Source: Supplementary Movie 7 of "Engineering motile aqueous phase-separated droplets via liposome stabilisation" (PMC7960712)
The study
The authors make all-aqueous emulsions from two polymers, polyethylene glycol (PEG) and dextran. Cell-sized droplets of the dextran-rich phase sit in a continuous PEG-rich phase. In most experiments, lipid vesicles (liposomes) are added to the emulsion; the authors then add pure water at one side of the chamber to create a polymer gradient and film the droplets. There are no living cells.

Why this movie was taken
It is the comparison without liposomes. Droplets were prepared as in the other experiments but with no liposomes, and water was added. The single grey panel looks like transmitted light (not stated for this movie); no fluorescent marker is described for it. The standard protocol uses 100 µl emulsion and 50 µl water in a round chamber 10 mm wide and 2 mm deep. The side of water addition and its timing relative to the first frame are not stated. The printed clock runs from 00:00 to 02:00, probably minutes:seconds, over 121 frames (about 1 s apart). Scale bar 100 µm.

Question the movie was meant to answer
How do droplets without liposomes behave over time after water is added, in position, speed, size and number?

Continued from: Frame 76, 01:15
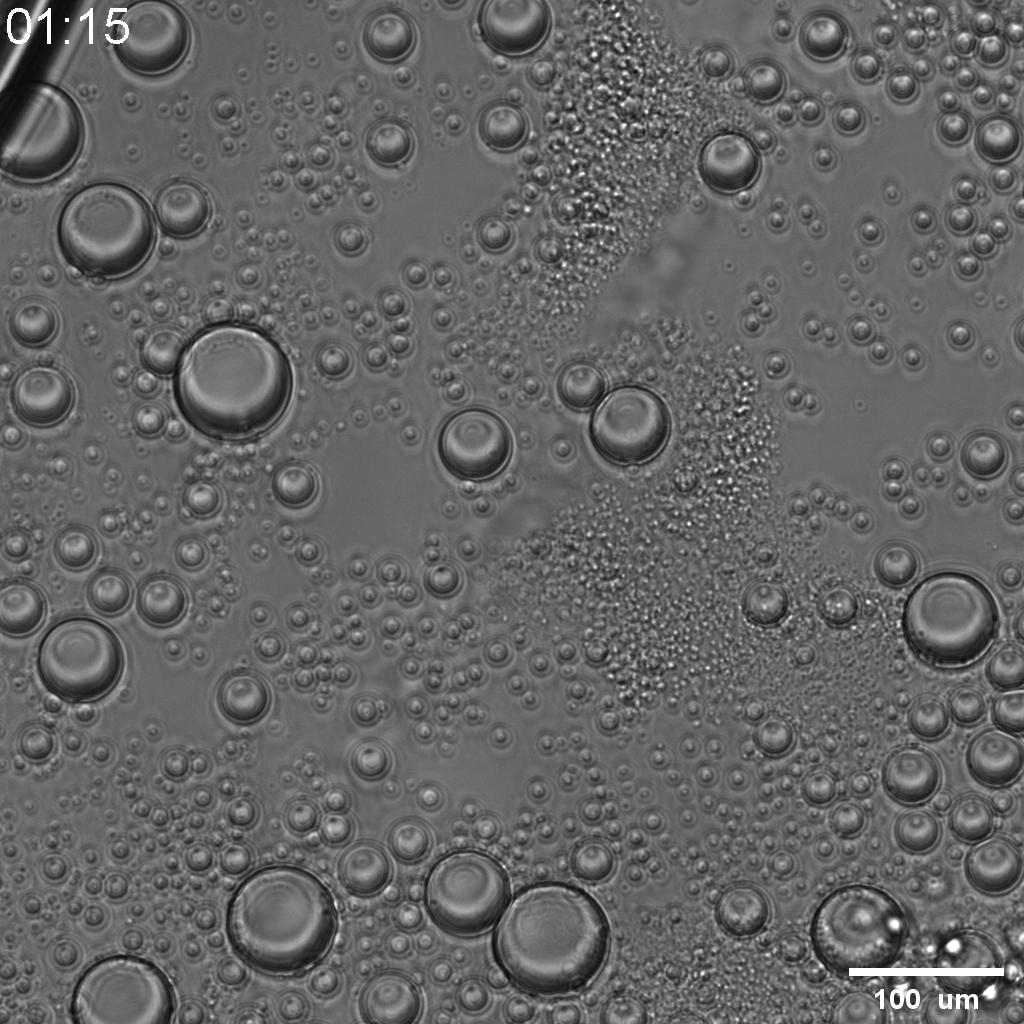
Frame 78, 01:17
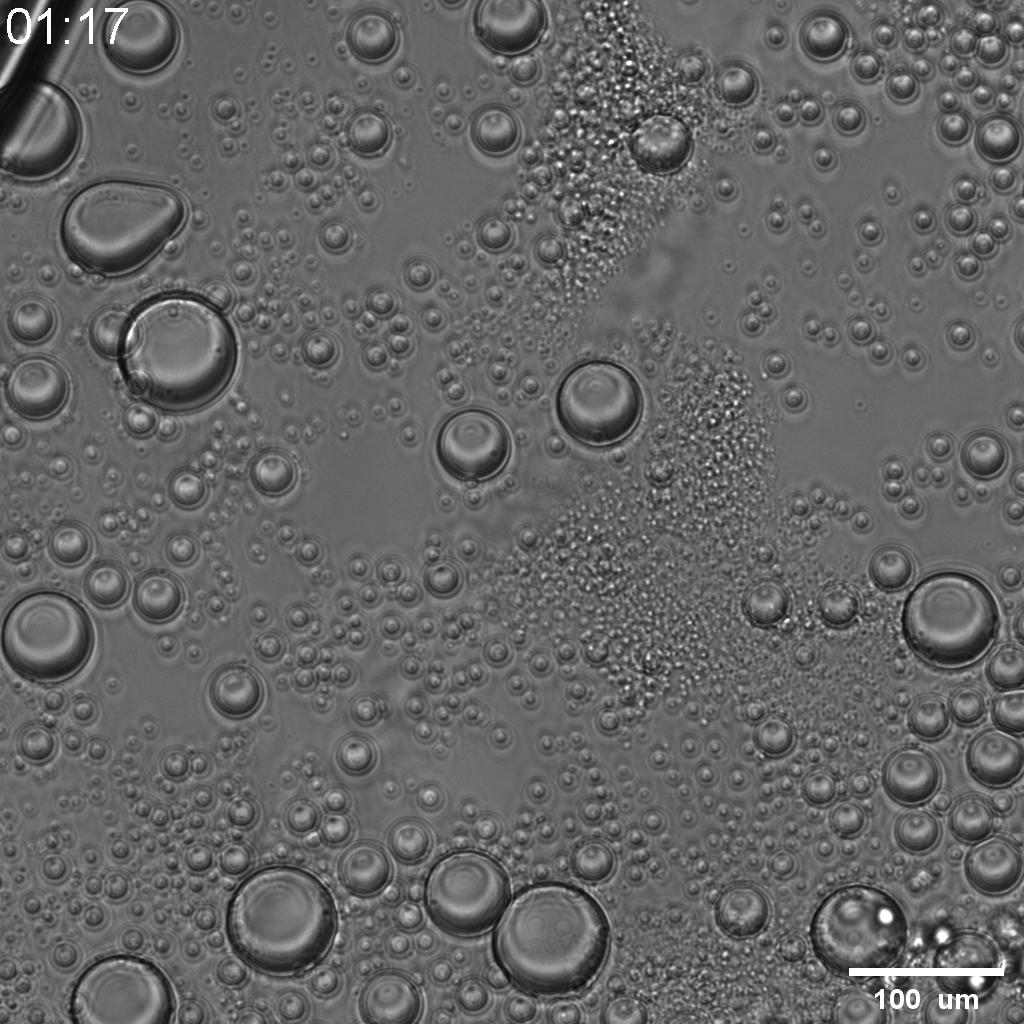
The dextran-rich droplets keep fusing, and a second merger is caught midway. In the upper left, droplets of about 63 and 36 µm still have separate outlines at 01:16, and by 01:17 they share one smooth teardrop outline about 80 µm long. The PEG film between them has therefore ruptured, and interfacial tension is pulling the smaller droplet's contents into the larger. That the shape is still visible is consistent with the very low tension of such interfaces, which round slowly against viscous resistance. Like the oval seen at 00:56, this supports a variable drainage wait followed by rounding within a second or so.

The third member of the central trio merges by 01:16, giving a droplet of about 55 µm. At lower left, a travelling droplet touches its neighbour at 01:16 and both become one of about 59 µm by 01:17. Both sizes match summed volumes.

The largest droplet travels at about 20 µm/s, carrying the small droplet ahead, whose image its rim overlaps without fusion, probably at another height. The bottom pair stays unfused.

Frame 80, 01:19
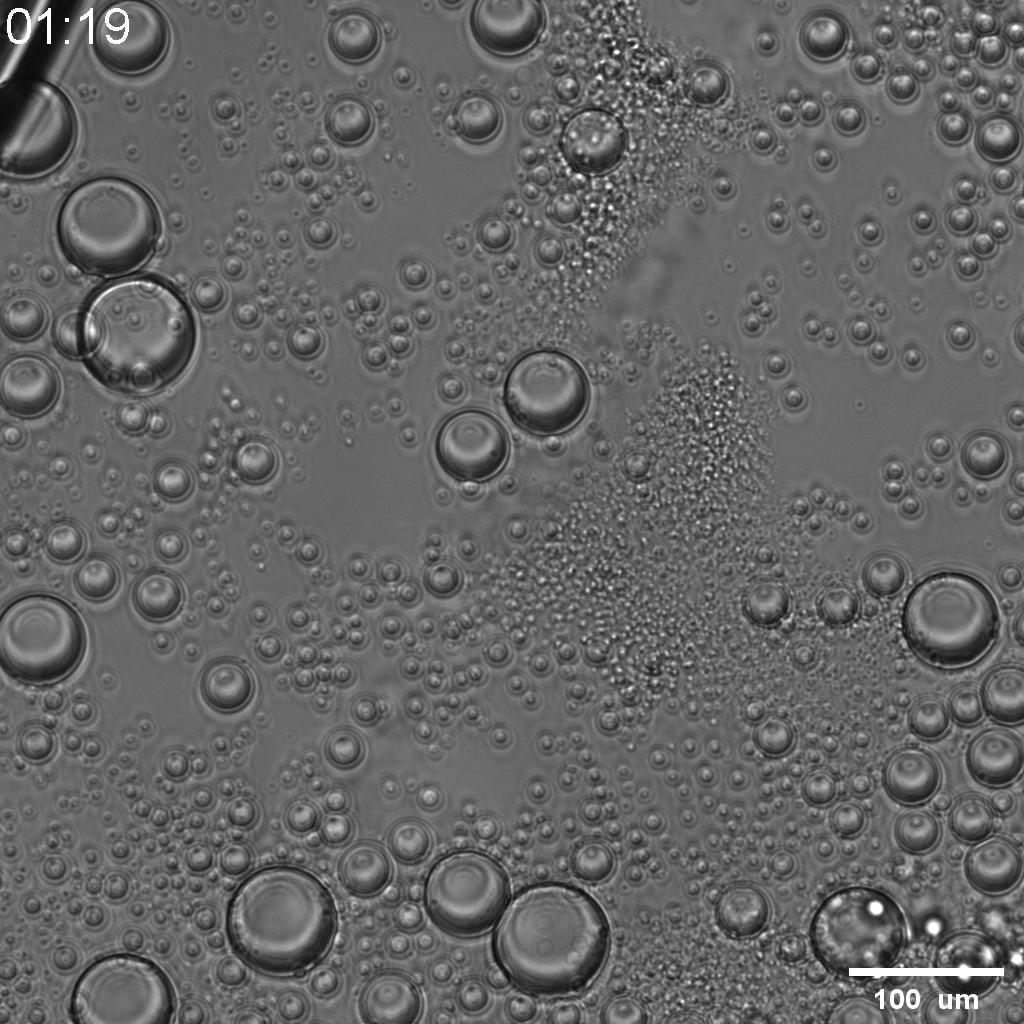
Interfacial tension finishes the merger that was caught midway. The teardrop in the upper left is nearly round by 01:18 and round by 01:19, about 65 µm across, close to the summed volume of its two parent droplets. Rounding therefore takes 1 to 2 s once the PEG film ruptures, as the earlier notes inferred. The two droplets touching at the right edge also fuse by 01:18.

Transport is setting up new encounters. The largest droplet slows to about 14 µm/s and now reaches the newly rounded droplet without fusing; crowding or growing film resistance may be braking it. Small droplets inside its outline stay put as it passes, so they probably lie at another height and are not trapped PEG-rich phase carried with it. The 55 µm central droplet moves leftward at about 17 µm/s, closing to within roughly 10 µm of its stationary 46 µm neighbour. In the upper fine-droplet band, a droplet still travels at about 22 µm/s.

The bottom pair remains unfused, and large resting droplets keep their size.

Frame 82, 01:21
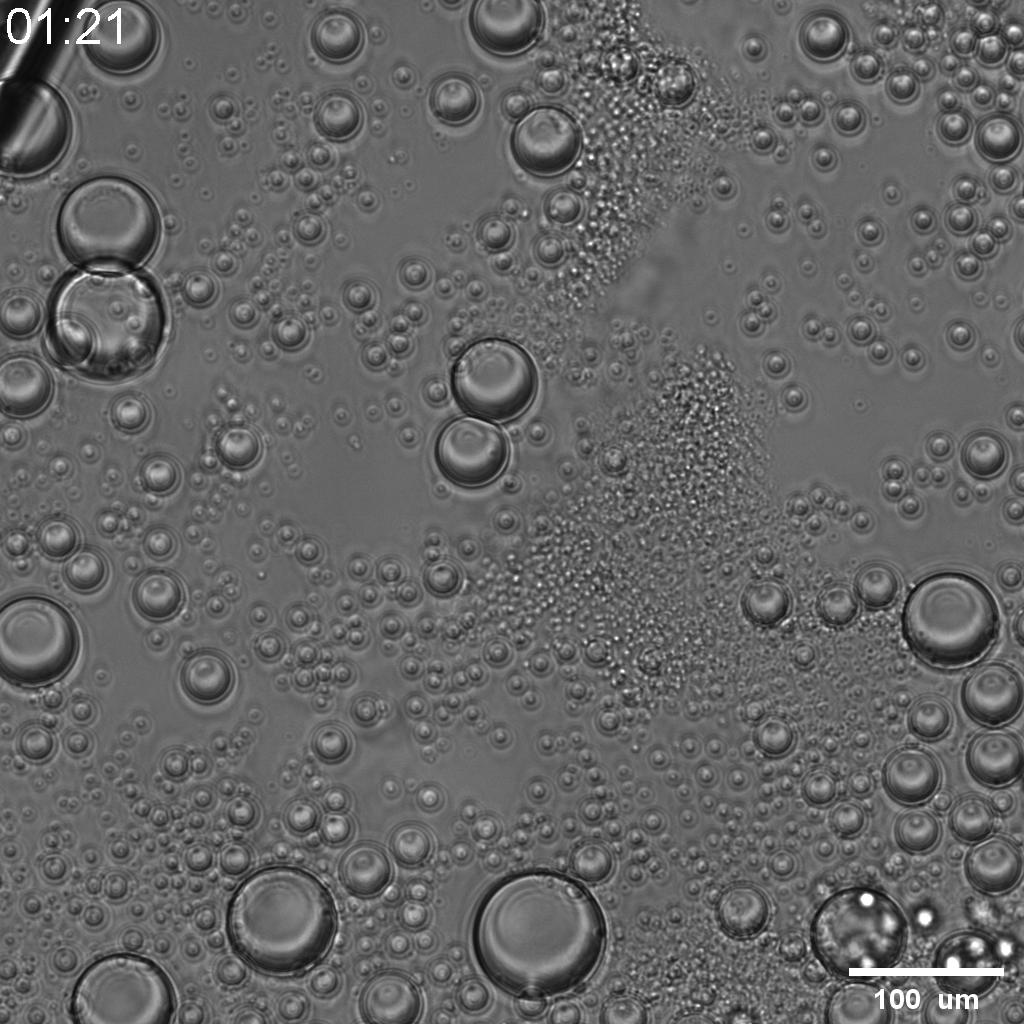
The bottom pair, in contact since the first frame, finally coalesces. Its droplets, about 55 and 75 µm across, keep separate outlines at 01:20 and are one nearly round droplet of about 84 µm by 01:21, matching their summed volume. Their contact therefore delayed fusion for at least 80 s, while rupture and rounding took about a second. Slow drainage of the PEG film is the likely cause, since broad films between large droplets drain slowly; a gradual approach from different heights remains possible. Near the right edge, a small droplet is also absorbed by 01:20.

The 55 µm central droplet reaches its 46 µm neighbour and slides over its upper side at about 17 µm/s, unfused, barely nudging it. The largest travelling droplet slows further to about 11 µm/s as its outline overlaps the resting droplet's, so the two probably lie partly at different heights. At the top, a roughly 45 µm droplet leaves the fine-droplet band little changed in size, again favouring sliding past over wholesale uptake. Large resting droplets show no shrinkage.

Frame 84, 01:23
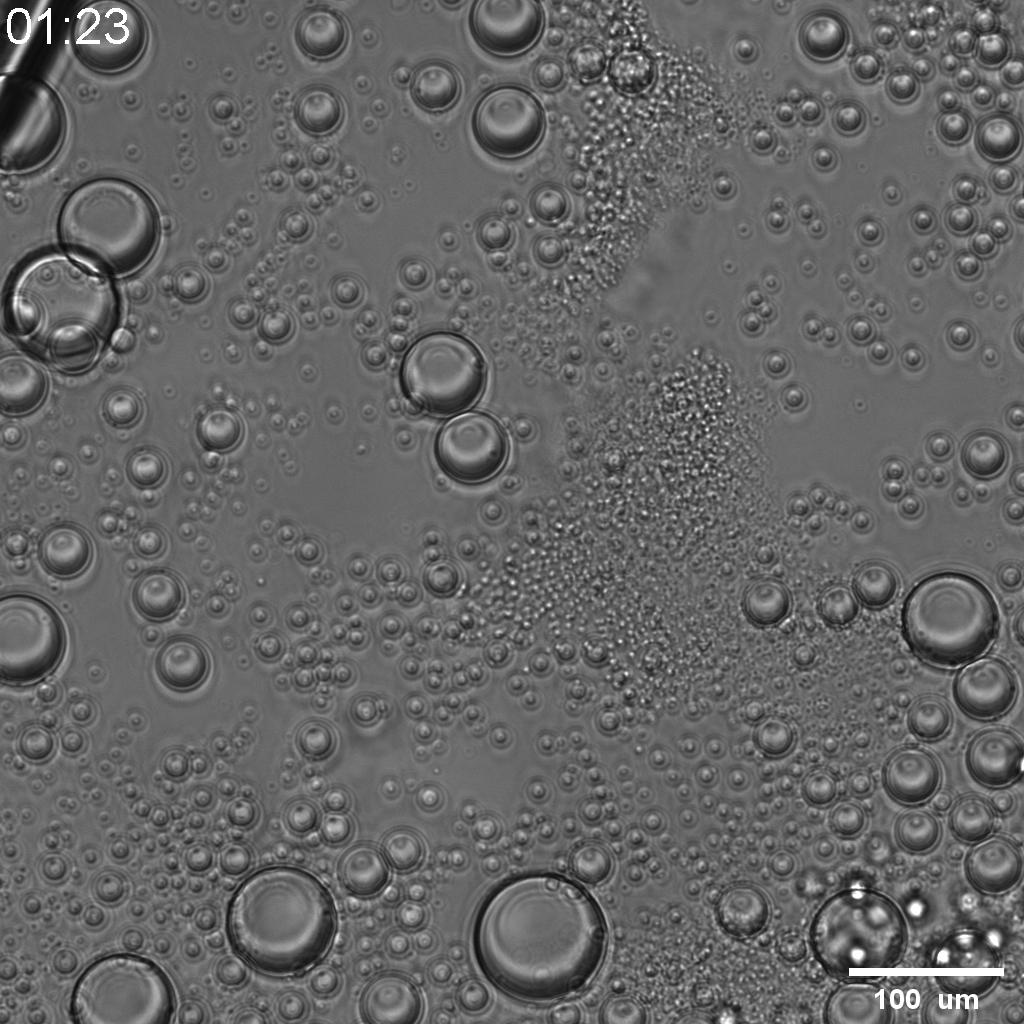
Most transported droplets slide past resting ones without fusing, and one new merger fits the usual pattern. At the left, droplets of about 25 and 29 µm remain separate at 01:22 and form one of about 35 µm by 01:23, matching their summed volume.

The largest travelling droplet does not stall. It goes from about 13 to 17 µm/s as it clears the resting droplet, which barely moves. Two small droplets beneath its outline hold their places as it crosses them, strengthening the case that much apparent overlap is passage at different heights. Its earlier slowing was thus temporary, perhaps from thin-film friction near that neighbour. The 55 µm central droplet likewise passes its neighbour's upper side at about 16 µm/s and remains unfused.

The newly fused bottom droplet, about 84 µm across, stays nearly still, so fusion does not immediately release a droplet from rest. Near the right edge, a roughly 41 µm droplet drifts slowly into contact with a larger one. Large resting droplets keep their size.

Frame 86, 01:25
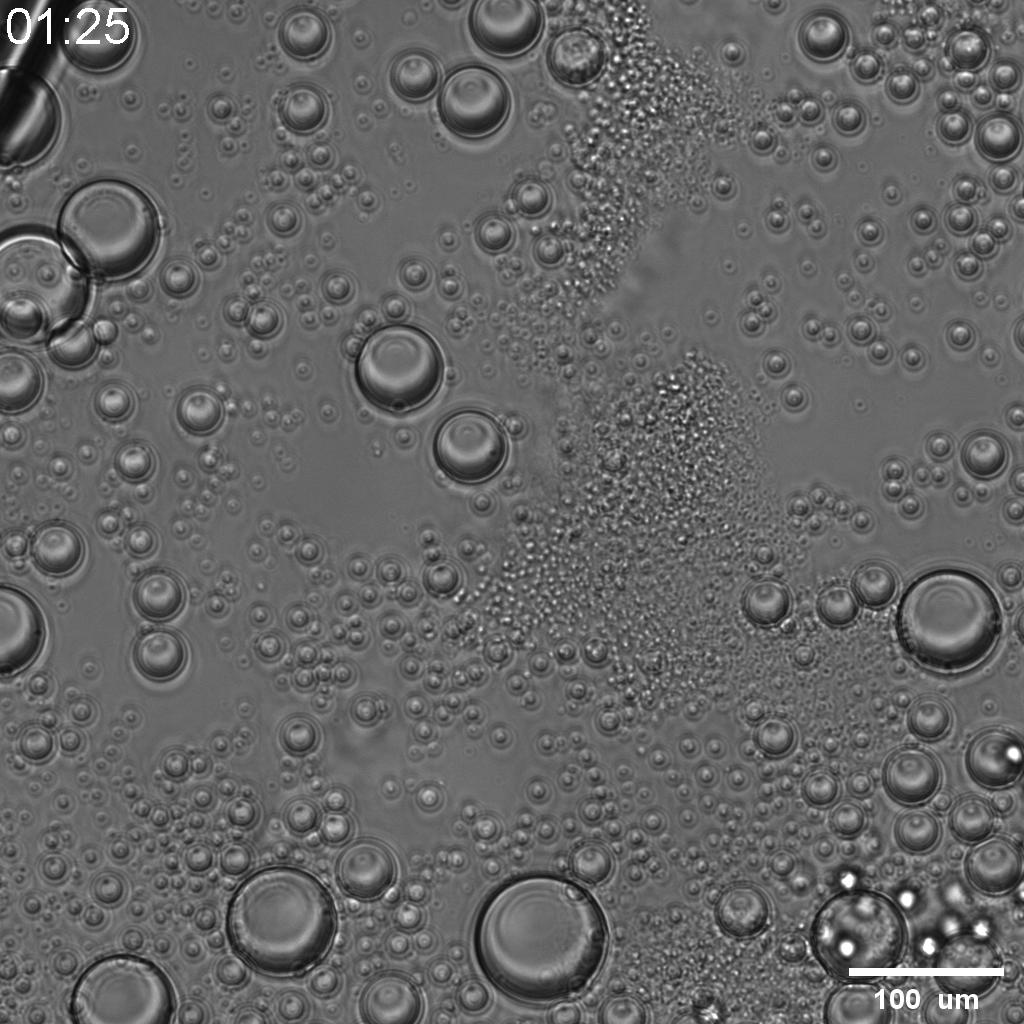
Fusion keeps lowering the number of dextran-rich droplets, and one delayed contact now resolves. Near the right edge, the roughly 41 µm droplet that drifted into contact with its larger neighbour (about 61 µm) is absorbed by 01:24; the product is about 67 µm, matching the summed volume. Droplets of about 32 and 27 µm at lower left also merge by 01:24. In the upper fine-droplet band, a travelling droplet meets a smaller one at 01:24 and they fuse by 01:25.

The 55 µm central droplet slides free of its stationary neighbour at about 14 µm/s without fusing. As the largest travelling droplet begins to cross the left edge of the field, a small droplet emerges unchanged from beneath it, strongly supporting passage at different heights.

At the top, a roughly 47 µm droplet moves at about 13 µm/s and catches a smaller one moving at about 8 µm/s. Unequal speeds thus create contacts, though size and height remain inseparable. Large resting droplets keep their size.

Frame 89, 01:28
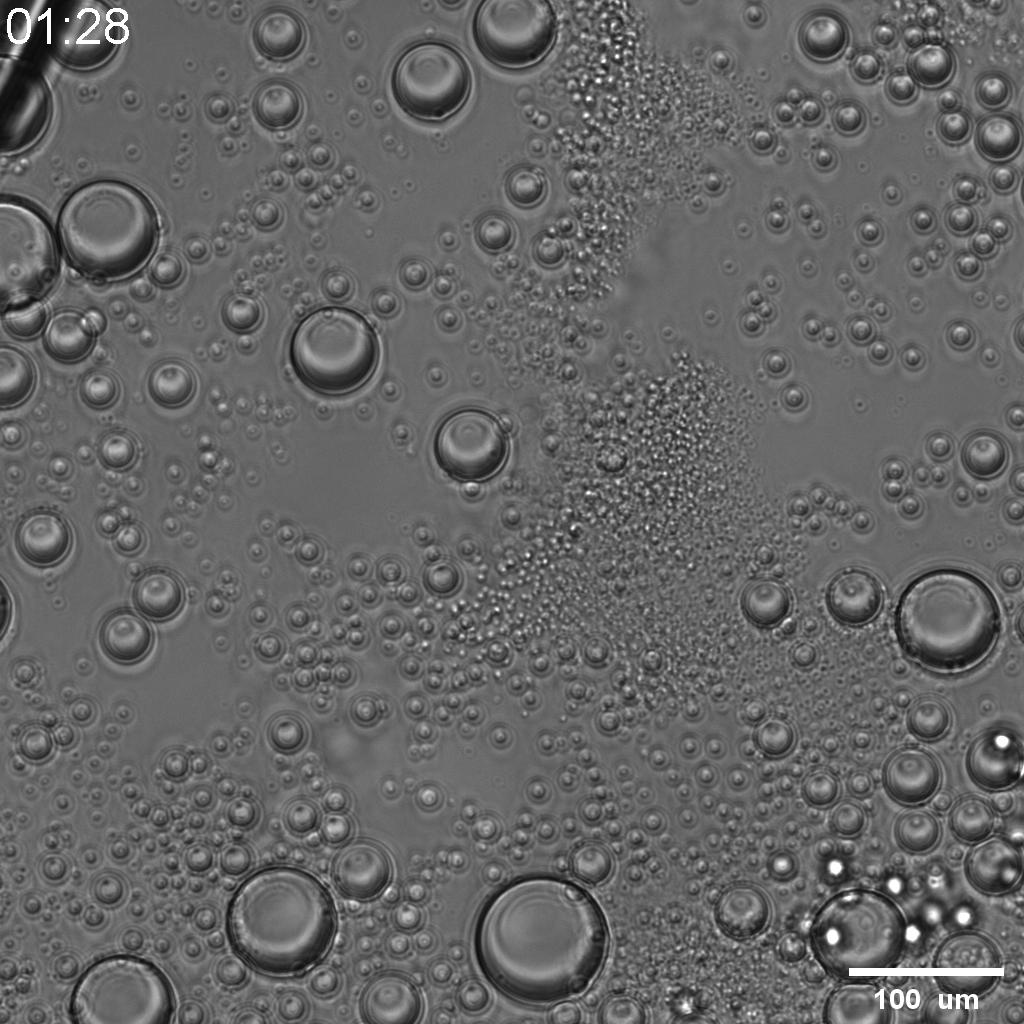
Bare interfaces keep fusing after variable delays, so dextran-rich droplets become fewer and larger. At the top, the pair that came together because of unequal speeds (about 47 and 33 µm) still has two outlines at 01:26 and is one droplet by 01:27. A second pair beside the fine-droplet band does the same. Left of the large right-hand droplet, droplets of about 31 and 27 µm merge between 01:27 and 01:28. The products, about 51, 54 and 36 µm, roughly match their summed volumes, again favouring fusion over swelling.

The 55 µm central droplet moves on at about 15 µm/s, well clear of its stationary neighbour. At lower left, a droplet slides around a fixed one at about 8 µm/s without fusing. At lower right, out-of-focus bright bodies drift together at about 4 µm/s across droplets that stay still. They probably lie at another height, supporting height-dependent flow over settled droplets. Large resting droplets still show no dissolution.

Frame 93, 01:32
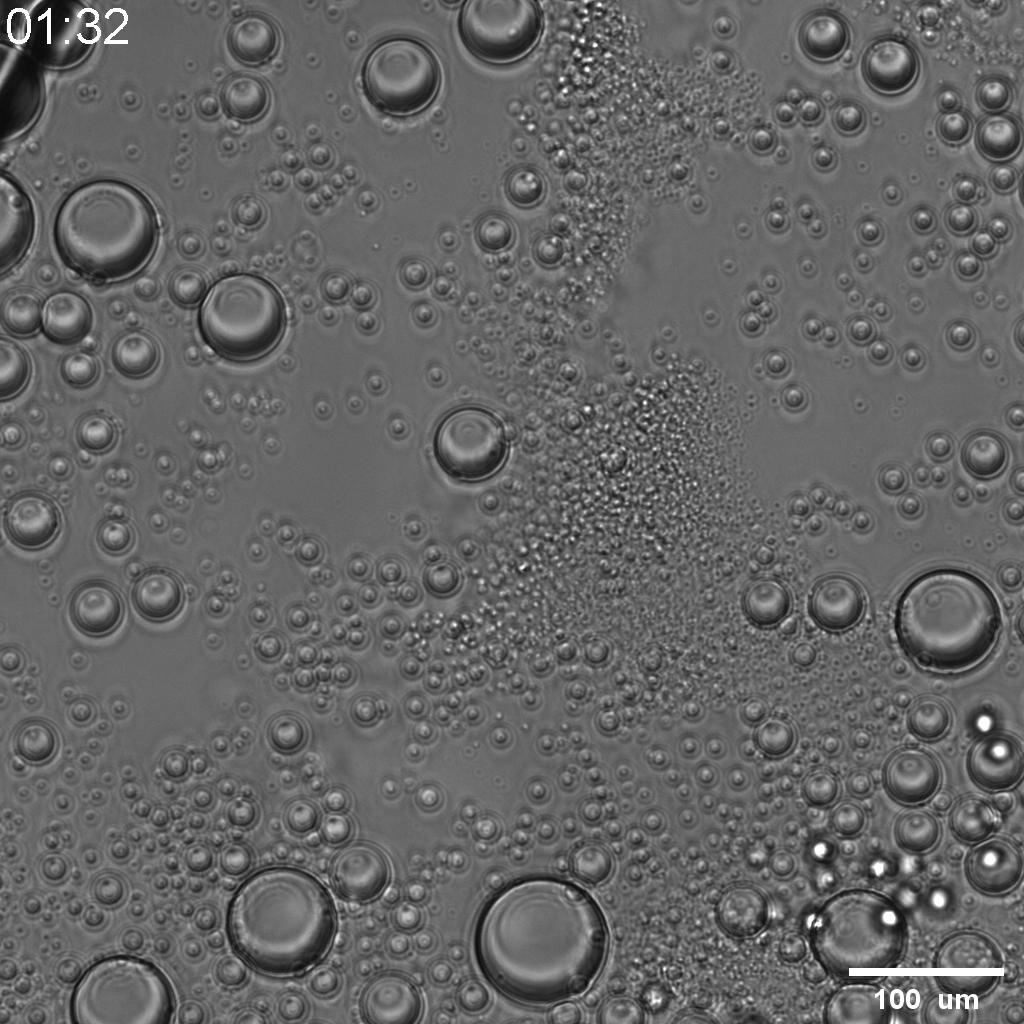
Shared flow still delivers dextran-rich droplets to one another, and their uncoated interfaces fuse. At upper right, three neighbours of about 29, 21 and 20 µm become one droplet of about 36 µm by 01:31, near their summed volume. On the left, a small droplet disappears into its roughly 33 µm partner by 01:30. By 01:32 the resting 67 µm droplet has apparently absorbed a roughly 20 µm droplet that had drifted to its rim, a volume too small to enlarge it noticeably.

The 55 µm droplet continues leftward at about 16 µm/s and catches one of about 25 µm. The smaller droplet speeds up as the gap closes, so the larger probably pushes it through the intervening PEG-rich fluid; they now touch unfused. At lower left, the sliding droplet has rounded its fixed neighbour and separated. The fused droplet at the top has slowed to about 5 µm/s, so motion remains locally variable. Large resting droplets still show no dissolution.

